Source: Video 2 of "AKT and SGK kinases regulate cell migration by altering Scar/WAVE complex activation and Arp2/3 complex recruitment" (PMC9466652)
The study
The authors use Dictyostelium cells lacking the kinases PKB/AKT (gene pkbA), SGK (gene pkgB, protein PkgB) or both, and ask what these kinases do in cell movement, protrusion formation and the actin machinery. Cells grown on bacteria are placed in a well and move under a layer of agarose containing folate, a chemoattractant.

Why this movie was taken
It is a re-expression test. Top panel, labelled pkgB-: the knockout. Bottom panel, labelled pkgB-/pkgB: the knockout carrying an extrachromosomal plasmid that expresses pkgB. Both were filmed live by DIC microscopy (60x objective, according to the methods), so there is no fluorescent marker and grey levels show shape and relief only. The supplement gives one frame every 2 s, which fits the printed clock (min:s, 00:00 to 01:18, 40 frames); the methods say 3 s. Scale bar 10 µm. The direction of the folate gradient in the frames is not stated.

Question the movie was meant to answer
How do the protrusions, shape and movement of pkgB- cells compare with those of pkgB- cells in which pkgB is expressed again?

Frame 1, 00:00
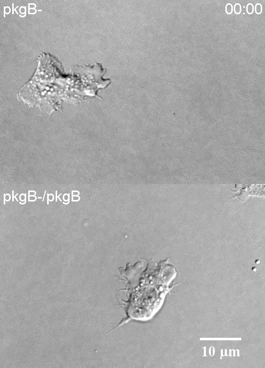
These are Dictyostelium amoebae crawling beneath agarose, a setting in which vegetative cells use folate receptors to sense bacteria. Normally Ras, PI3K and TORC2 signalling at the leading side promotes Arp2/3-driven actin assembly, which pushes out pseudopods, while myosin II contracts the rear and sides and limits competing protrusions. PkgB, a membrane-anchored kinase activated through TORC2 and PDK1 in other work, sits downstream of these signals. The experiment asks which features of protrusion and movement depend on it, by comparing the knockout with knockout cells given the gene back.

The pkgB- cell is spread thin and elongated, about 24 µm long, with a broad, fan-like sheet at one end, a toothed margin at the other and a narrower waist between them. Both ends could be protrusive, or one could be a poorly retracted rear; a single frame cannot decide. The re-expressing cell, about 18 µm long without its tail fibre, looks more clearly polarized: smooth lobes free of granules, probably pseudopods filled with actin network, extend from one end, opposite a rounded, thick rear trailing a thin fibre still probably stuck to the substrate. Fine filopodia or retraction fibres line its flanks. Vesicles, probably including phagosomes and contractile vacuoles, fill both cell bodies. With one main cell per genotype, these differences are only a starting point.

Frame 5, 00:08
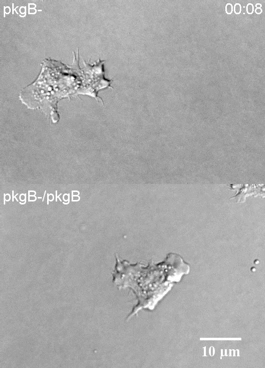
The re-expressing cell is turning protrusion into displacement. One of its two lobes widens into a smooth pseudopod that advances about 3 µm in 8 s, and vesicles stream up to its base but stay out of its tip, as expected if dense Arp2/3-built actin excludes organelles. The other lobe spreads more slowly, fills with vesicles and becomes spiky, so the two fronts still compete. Meanwhile, the rounded rear draws forward and tapers, probably through myosin II contraction, and the tail fibre shortens, perhaps as its adhesion lets go.

The pkgB- cell remodels its edge but barely travels. Slender spikes, probably filopodia, rise from its flank, its toothed end becomes more ridged, and part of its broad sheet withdraws while a narrow, blunt finger extends beside it. Its ends stay nearly in place, so actin assembly evidently still occurs without PkgB, but here it is scattered and no front dominates. Eight seconds is too short to call this a defect.

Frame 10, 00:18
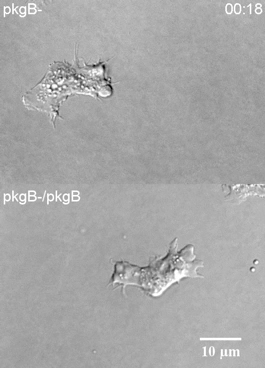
The re-expressing cell is straightening onto one axis while its leading pseudopod splits. The tail fibre retracts in the first few seconds and the old rear is drawn about 3 µm into the flank, consistent with adhesion release plus myosin II contraction. The smooth front first becomes ruffled and spiky, then resolves into a pointed projection, a rounded lobe and a forked sheet, probably because actin assembly breaks up into separate patches. The front still gains about 3 µm. The competing lobe narrows and stalls with its tip in place, so the cell stretches and that lobe may be becoming the new rear.

The pkgB- cell is not stationary: its body creeps toward the toothed end, about 1 µm in 10 s and nearly 2 µm since the start, so the broad, flat sheet is trailing. Its blunt finger collapses into a spiky remnant and that sheet draws back slightly. At the leading end, a smooth round bulge appears within about 2 s and enlarges, perhaps a pressure-driven bleb or a new pseudopod. Both genotypes make several protrusions; so far the knockout's add up to a slower advance.

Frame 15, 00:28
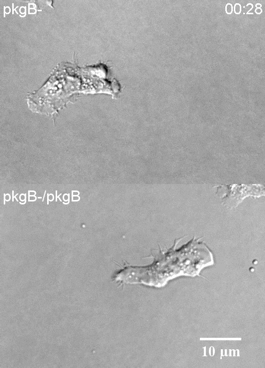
The re-expressing cell has resolved its split front into a single leading edge. Within about 4 s the forked sheet fills in, then widens into a smooth, convex margin that gains 2-3 µm overall. Meanwhile the pointed projection and rounded lobe shrink to thin spikes on the flank, probably retraction fibres or filopodia. One actin-assembly patch has apparently outcompeted its neighbours, perhaps helped by cortical contraction at the sides. Vesicles follow closely, leaving only a narrow clear rim. The stalled lobe tapers into a spiky tail with its tip nearly fixed, supporting its conversion to the rear, still adherent.

The pkgB- cell's round bulge flattens within 2-4 s, so it was short-lived, though whether it was a bleb or an abandoned pseudopod stays open. A small new protrusion then extends about 2 µm at that end, beside a thick lobe that persists. The trailing sheet and its spiky remnant withdraw about 1 µm, so the body keeps creeping the same way at roughly 6 µm/min. The mutant therefore holds a direction even though no single protrusion lasts.

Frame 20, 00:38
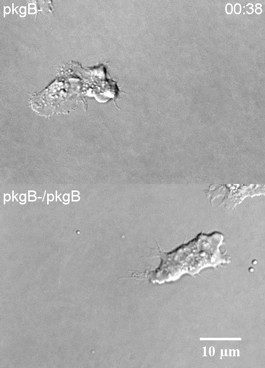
The re-expressing cell completes a movement cycle by freeing its rear. Within about 2 s the cytoplasm drains from the stalled lobe and its blunt end jumps roughly 6 µm forward, leaving a thin, spiky remnant that dwindles to retraction fibres. This confirms that the lobe had become the tail, and the abruptness suggests adhesions yielding to myosin II tension. A smooth knob swells beside the tail at that moment and over the next few seconds becomes the rounded new rear, perhaps starting as a bleb driven by the contraction. The cell shortens from about 26 to 22 µm while its front gains 3-4 µm. After about 6 s, that front splits again into a smooth lobe and a spiky patch.

The pkgB- cell spreads slightly while its body continues to creep about 1 µm. Its thin, granular sheet fills the concave flank, while a blunt bulge forms on the side of the thicker leading end. That end does not advance; the shift comes from the trailing sheet drawing in by under 1 µm and from cytoplasm redistributing forward.

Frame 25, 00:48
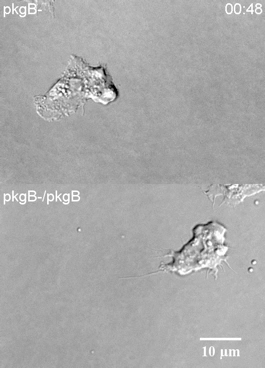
The re-expressing cell settles its second front split in favour of the smooth lobe and turns toward it. Over about 8 s that lobe narrows while advancing, then broadens abruptly into a lumpy, blunt front in the last 2 s, for a net gain of 2-3 µm. The competing spiky patch stops advancing and leaves fine fibres on the flank, probably retraction fibres, although a small rounded bulge appears there at the end. The rear draws in steadily by about 5 µm, without another jump, so the cell shortens and thickens, probably through myosin II contraction. One tail fibre stays anchored at its tip and is pulled longer, so detachment is incomplete.

The pkgB- cell's creep nearly stops because it contracts from both ends: the trailing sheet draws in about 1 µm, while the thick leading end rounds up, loses its spikes and gives back up to 1 µm, shortening the cell from about 24 to 22 µm. A smooth, round bulge forms at that end without gaining ground. Its thin flank sheet rises by 1-2 µm into a peak and the older sheet narrows at its tip but spreads sideways, so one protrusion is again exchanged for another.

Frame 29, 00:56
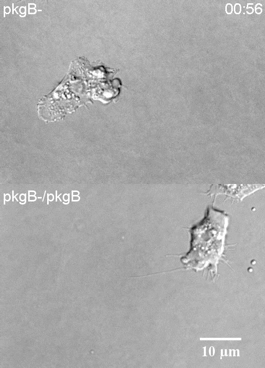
The re-expressing cell has completed its turn and rebuilt its lumpy front into a single pseudopod. For about 4 s the front reshapes with modest gain. It then pushes out a smooth sheet about 4 µm deep that holds no granules, probably dense actin network, for a net advance of 3-4 µm. The small bulge on the flank is absorbed by 00:54, leaving only fine fibres, so that side no longer competes. The rear swings in behind the new axis by about 4 µm, ending in a small round knob, either a bleb or the collapsed tail. The anchored fibre's tip seems to slip forward by 1-2 µm in the last few seconds, perhaps as its grip weakens. From 00:54 a thin fibre of the neighbouring cell appears to meet the front, though DIC cannot prove that the membranes touch.

The pkgB- cell resumes its creep: the old sheet withdraws about 1 µm while the thick end gains about 1 µm, then forms a sharply outlined, round bulge, perhaps a bleb. The body moves about 1 µm in 8 s, in the same direction as before.

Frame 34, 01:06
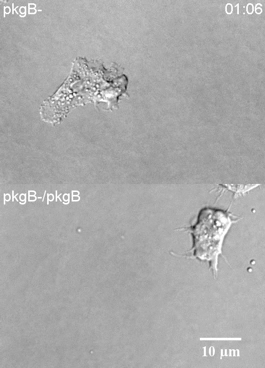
The re-expressing cell pauses at its front while its rear finishes detaching. The long tail fibre holds until about 01:02, its tip creeping forward only about 2 µm; the tip then recoils about 7 µm within 2 s, and the slackened fibre bends into a hook and shortens. This fits an adhesion failing under tension. The rear knob is absorbed and the rear draws in a further 2-3 µm, but one thick, spiky tail still holds. At the front, vesicles enter the previously clear sheet and one corner shrinks to spikes. A smooth, rounded bulge then appears beside it by 01:02 and broadens into a blunt, two-lobed edge, without net advance. The neighbour's first fibre lifts clear by 01:06, but a second one has joined the spiky corner and still spans the gap, so adhesion between the cells is likely, though inhibition of the front by the neighbour is possible but unproven. The pseudopod has probably ended its growth phase and a new one is starting.

In the pkgB- cell, the thick end resolves toward one blunt front: its upper lobe thins into a spiky margin while the remainder gains about 1 µm. The trailing sheet narrows and withdraws about 0.5 µm, and the body moves about 1.4 µm in 10 s, so direction is held and the creep quickens.

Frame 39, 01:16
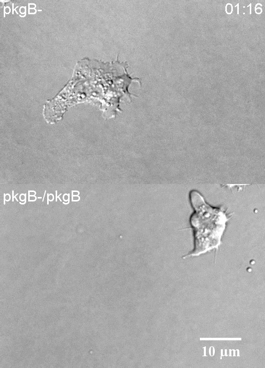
The re-expressing cell builds a new pseudopod from the stalled front and releases its thick tail. One corner swells into a granule-free knob by 01:10, then lengthens at an even pace to a finger gaining about 4 µm, roughly 0.5-0.6 µm/s. That steadiness favours actin assembly over a single bleb, and the rate matches the mean of 0.55 µm/s for pseudopods of starved Dictyostelium (PMC7725310), though a bleb could have started it. The rest of the front becomes spiky and stops advancing. The finger grows on the side away from the neighbour, which itself withdraws; contact-induced repolarization is possible but unproven. The thick tail thins to a fibre, and the rear tapers into the previously hooked process, whose tip slides in about 3 µm. A round flank bulge, perhaps a bleb, enlarges late.

The pkgB- cell loses its blunt front, which collapses into a concave, spiky edge within about 4 s. A corner of that edge sends out a thin process, about 2 µm long by 01:10, that lengthens and curls in front of the gap, probably a filopodium or narrow ruffle. A thin sheet on one side and a small lobe on the other expand while the trailing end narrows and withdraws under 1 µm. The body still advances nearly 2 µm in 10 s, its fastest stretch, so this cell can move on several small protrusions without one stable front.

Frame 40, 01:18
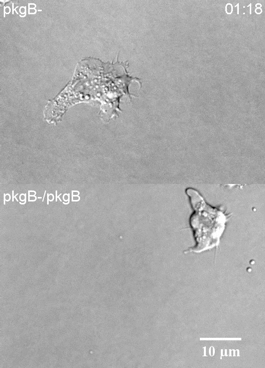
The re-expressing cell is still extending its new finger and moving its contents into it. In 2 s the granule-free tip gains roughly 1-2 µm and swings sideways, farther from the withdrawing neighbour, while vesicles enter the finger's base. This continued growth supports an actin-driven pseudopod, with cytoplasm probably pushed forward by rear contraction. The flank bulge broadens and merges into the cell outline rather than becoming a rival front. The rear and tail tip draw in about 1 µm, so this tail is still sliding rather than snapping free.

The pkgB- cell barely changes: its small lower lobe lengthens by about 0.5 µm, its front stays concave beneath the curled thin process, and the trailing end holds its place.

Across the movie, both cells advance in a consistent overall direction, but only the re-expressing cell does so through broad, smooth pseudopods that repeatedly win and are followed by marked rear release; the knockout creeps on short-lived small protrusions. That fits PkgB helping coordinate protrusion, contraction and detachment, though one cell per genotype cannot establish rescue.

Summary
Dictyostelium crawls by building an actin-rich pseudopod at one side while myosin II contraction and adhesion release bring up the rear. PkgB normally acts downstream of TORC2 and PDK1. The re-expressing cell ran this cycle repeatedly. Competing lobes were present at 00:00, the front split at 00:18, and one edge won by 00:28. The losing lobe became the tail and pulled free between 00:28 and 00:38. The cell turned from 00:48 to 00:56, its long tail fibre recoiled after 01:02, and a new finger grew from about 01:10 to the end. Its body moved roughly 22 µm in 78 s, about 17 µm/min.

The pkgB- cell kept replacing sheets, spikes and round bulges without keeping one front. A blunt front emerging by 01:06 had collapsed by 01:16 into a concave edge with a thin, curling process. Yet its small shifts added up: its body moved about 8 µm the same way, roughly 6 µm/min, pausing at 00:38-00:48 when both ends drew in and quickening near the end. The flat, granular sheet was its rear. It was polarized and slow rather than immobile.

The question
Partly answered. Both cells form protrusions, so PkgB is not needed to make them. The pkgB- cell is flatter, with thin sheets and spiky edges, unstable fronts and a slowly withdrawing rear (00:00, 00:18, 00:48, 01:18). The pkgB-/pkgB cell becomes more compact, its outline shrinking by about 30% while the knockout's does not, and it forms smooth pseudopods, releases its tail and travels about 2.7 times as far (00:18, 00:48, 01:06, 01:18). Protrusion shape is the firmer evidence: in the paper's Video S1 another pkgB- cell also has mostly spiky, granular margins, and in Video S3 a double mutant given pkgB makes smooth, clear lobes. Speed is weaker evidence. The pkgB- cell in Video S1 covers about 19-21 µm in 78 s, much like the re-expressing cell here, and the wild-type cell about 40 µm. One followed cell per genotype, no wild type or empty-plasmid control in this movie, unknown PkgB level and unstated gradient direction mean that neither rescue of speed nor chemotaxis can be established. DIC does not show whether actin, myosin or adhesion causes the difference.

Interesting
First, the re-expressing cell's rear sometimes detaches abruptly (00:28-00:38, 01:02-01:06) and sometimes slides (01:06-01:18). Adhesions may fail under contractile tension, and PkgB could affect their turnover. The two behaviours are clear; the mechanism is a guess. Traction force microscopy with labelled myosin II and talin or paxillin, in both genotypes, would test it.

Second, several pkgB- sheets contain granules nearly to their edge (00:48, 01:06), whereas many re-expressing pseudopods start granule-free. Part of this is position, since the largest such sheet is the mutant's rear. In Video S4 a moving pkgB- cell expressing Lifeact has a dim leading part with small patches and fibres at its edge, at one point a concave front between curved arms like that here at 01:16, and a far brighter trailing lobe; an Ax2 cell is brighter at the front. Actin at the mutant's front may therefore be patchy rather than absent. Confidence is moderate at best: one cell, with saturated signal and unknown thickness. Lifeact with a volume marker, tracking protrusion age and position, would separate these.

Third, the re-expressing front stalls near a neighbour at 01:06, when a fibre still seems to join the two cells, then a finger grows away from it while the neighbour withdraws. This could be contact-induced repolarization, a local folate change or coincidence. Confidence is low. Scoring many encounters and near misses in uniform folate, with a Ras or PIP3 reporter, would test it.

